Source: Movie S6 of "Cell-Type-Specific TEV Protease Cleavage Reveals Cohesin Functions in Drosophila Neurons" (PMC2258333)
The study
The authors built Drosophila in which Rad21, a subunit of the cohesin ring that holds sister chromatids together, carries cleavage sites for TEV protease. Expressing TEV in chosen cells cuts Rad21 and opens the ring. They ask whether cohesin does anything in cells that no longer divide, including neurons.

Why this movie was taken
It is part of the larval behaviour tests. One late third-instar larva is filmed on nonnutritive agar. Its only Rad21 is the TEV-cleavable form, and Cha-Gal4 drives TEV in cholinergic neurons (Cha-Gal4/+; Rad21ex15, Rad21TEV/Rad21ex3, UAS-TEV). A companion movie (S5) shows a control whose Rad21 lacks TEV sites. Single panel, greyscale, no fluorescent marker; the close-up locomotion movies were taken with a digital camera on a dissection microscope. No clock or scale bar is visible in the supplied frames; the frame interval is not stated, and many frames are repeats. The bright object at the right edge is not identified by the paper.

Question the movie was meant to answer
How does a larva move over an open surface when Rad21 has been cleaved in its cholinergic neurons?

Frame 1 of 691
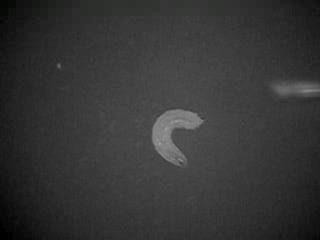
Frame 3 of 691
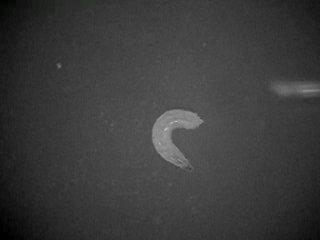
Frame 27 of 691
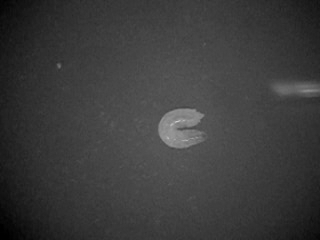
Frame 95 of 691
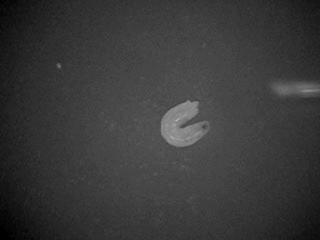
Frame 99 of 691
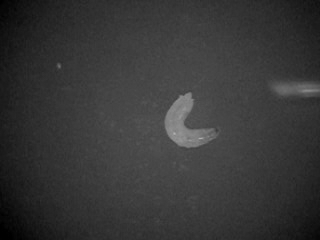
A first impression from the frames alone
Rear body axis rotates through more than a full turn in one direction and never unwinds. Seen: in the sampled frames the rear trunk's heading passes through all quadrants in the same sense. It points across the field at frame 1, has turned about a quarter by 99 and about a half by 133-158. It passes through oblique headings at 275-329, is back near its first direction at 512, and goes on by more than another quarter by 630. I estimate 1.3-1.4 turns in total, mostly in two bursts (1-158 and 329-630). The only clear opposite bend is the small head tip deflection near 163, and it does not unwind the rotation. This goes beyond the notes' count of same-sided bends, because the bias is cumulative. Inference: a lasting left-right imbalance in turning drive could produce circling. A chance run or one-sided injury fits as well. Anatomical left cannot be assigned because dorsal-up orientation is not established.

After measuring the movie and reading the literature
Cohesin-cut larva keeps turning to one side
In one film, one fly larva with cohesin cut in its cholinergic neurons always bent to the same side and turned through about one and a third full circles, while a second larva at the edge curled the other way; with one animal on each side and no retest, the cause of the one-sidedness is untested and may be ordinary individual preference or chance.

The observation is real, in one larva. I tracked the tail of the main animal and the direction of its rear trunk. The rear axis turned counter-clockwise on screen by 482 degrees by frame 631 and 513 by frame 665, or 1.3 to 1.4 turns. The largest unwinding was about 13 degrees; other settings that kept most frames gave 479-481 degrees. Of 142 elongated frames, 130 bent more than 15 degrees counter-clockwise and none more than 10 degrees the other way. Curled frames had to be read by eye. The supposed opposite bend near 163 is a movement of the head tip only. The second burst begins near 411, not 329.

The control larva in Movie S5 has a rear heading range of 18.5 degrees, net -4, bending slightly both ways. Mutant windows of equal length turn 38-216 degrees. Most of that difference is the published phenotype of repetitive curving. Only the constant direction is extra.

The cause of the direction is untested. The needed tests, a retest of the animal and signed scores in many larvae, cannot be run here. The claim that rotation goes beyond counting same-sided bends is weak: in crawling the rear follows the head's path, so such bends must accumulate. I count about five bending episodes, one on contact with the bright object. A fair coin gives the same side in all with probability about 0.06, and the movie was not chosen at random. Against my reading, a finer count of bends would make chance less likely, and the single control shows no handedness. A second larva, clipped by the field edge, bends clockwise in 17 of 17 frames from 603 to 635. Its genotype is not stated. It argues against a direction fixed by the treatment, but not against a random side per animal.

The source paper describes turning, head movement and backward crawling; the passages read never mention turn direction. Figure 7B panels ii, iii and v look like frames of this same animal, so their shared side is not independent support. Figure S7 shows one brain per condition and no left-right comparison.

Wild-type larvae on plain agar already show strong individual clockwise or counter-clockwise preferences and circular paths (PMC9822246). Disturbing EL interneurons gives asymmetric posture (PMC8856706). The most likely account, about 70%, is exaggerated bending on top of ordinary handedness or chance. A lasting neural imbalance from cohesin loss stays possible, at about 20%. What is left as new is one cleaved larva whose bends all share a side. Dorsal tracheal lines hint that these are left turns, tentatively.

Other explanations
1. Lasting left-right imbalance in neural drive caused by cohesin loss: about 20%. For: one bend sign across the tracked frames; removing EL neurons, or Eve from them, gives left-right asymmetric posture (PMC8856706). Against: the paper reports no gross change in cholinergic pattern or number, and Fig. S7B shows one brain per condition with no left-right count, so this is weak evidence; one animal only. The second larva does not exclude a random side per animal.
2. One-sided injury or muscle damage: about 5%. For: one bend sign. Against: the body straightens to under 10 deg at 279, 301 and 323, so it is not locked in a bend. Not testable further.
3. External cue (light, object, slope): about 4%. For: the head touches the object at about 217-249, then bends and backs away. Against: same-signed bends before and long after contact, with the heading passing all directions.
4. Camera rotation, splice or mirroring: under 1%. Fixed marks exclude rotation; mirroring would flip the sign but not its consistency.

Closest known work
PMC9822246 (opened), the nearest: wild-type rover and sitter larvae on homogeneous substrates have strong individual CW/CCW handedness and often circular paths. Same: persistent one-sided turning per animal on agar. Differs: normal larvae over 50 min, path turns, no cohesin. What is left as new: one cohesin-cleaved larva whose tight body bends all share one side.
PMC8856706 (opened): EL ablation or Eve loss gives left-right asymmetric posture and slow crawling. Differs: other gene, young larvae, no net circling in the passages read.
PMC4446794 (opened): robo mutants crawl in circles without turns. Differs: this larva makes large head turns.
PMC2258333 (source, opened): repetitive curving, no direction.
PMC4636142 (opening of abstract only): Nipped-B mutants as a CdLS model with behaviour changes; not opened, not a test.

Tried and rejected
- Camera rotation or splice as the cause: rejected, fixed marks stay put.
- Hidden unwinding between the reader's samples: at most 15 deg.
- Automatic bend for curled frames: the shortest path collapses when the body touches itself; values not used.
- Threshold 24 as a robustness test: too few frames.
- Fixed direction for all cleaved larvae: unlikely but not excluded, second larva bends CW in 17 of 17 frames, genotype not stated, body clipped.
- Second larva before 603: sign unreadable.
- Time scale from Fig. 7B projections: only rough matching by eye, so no rate is claimed.

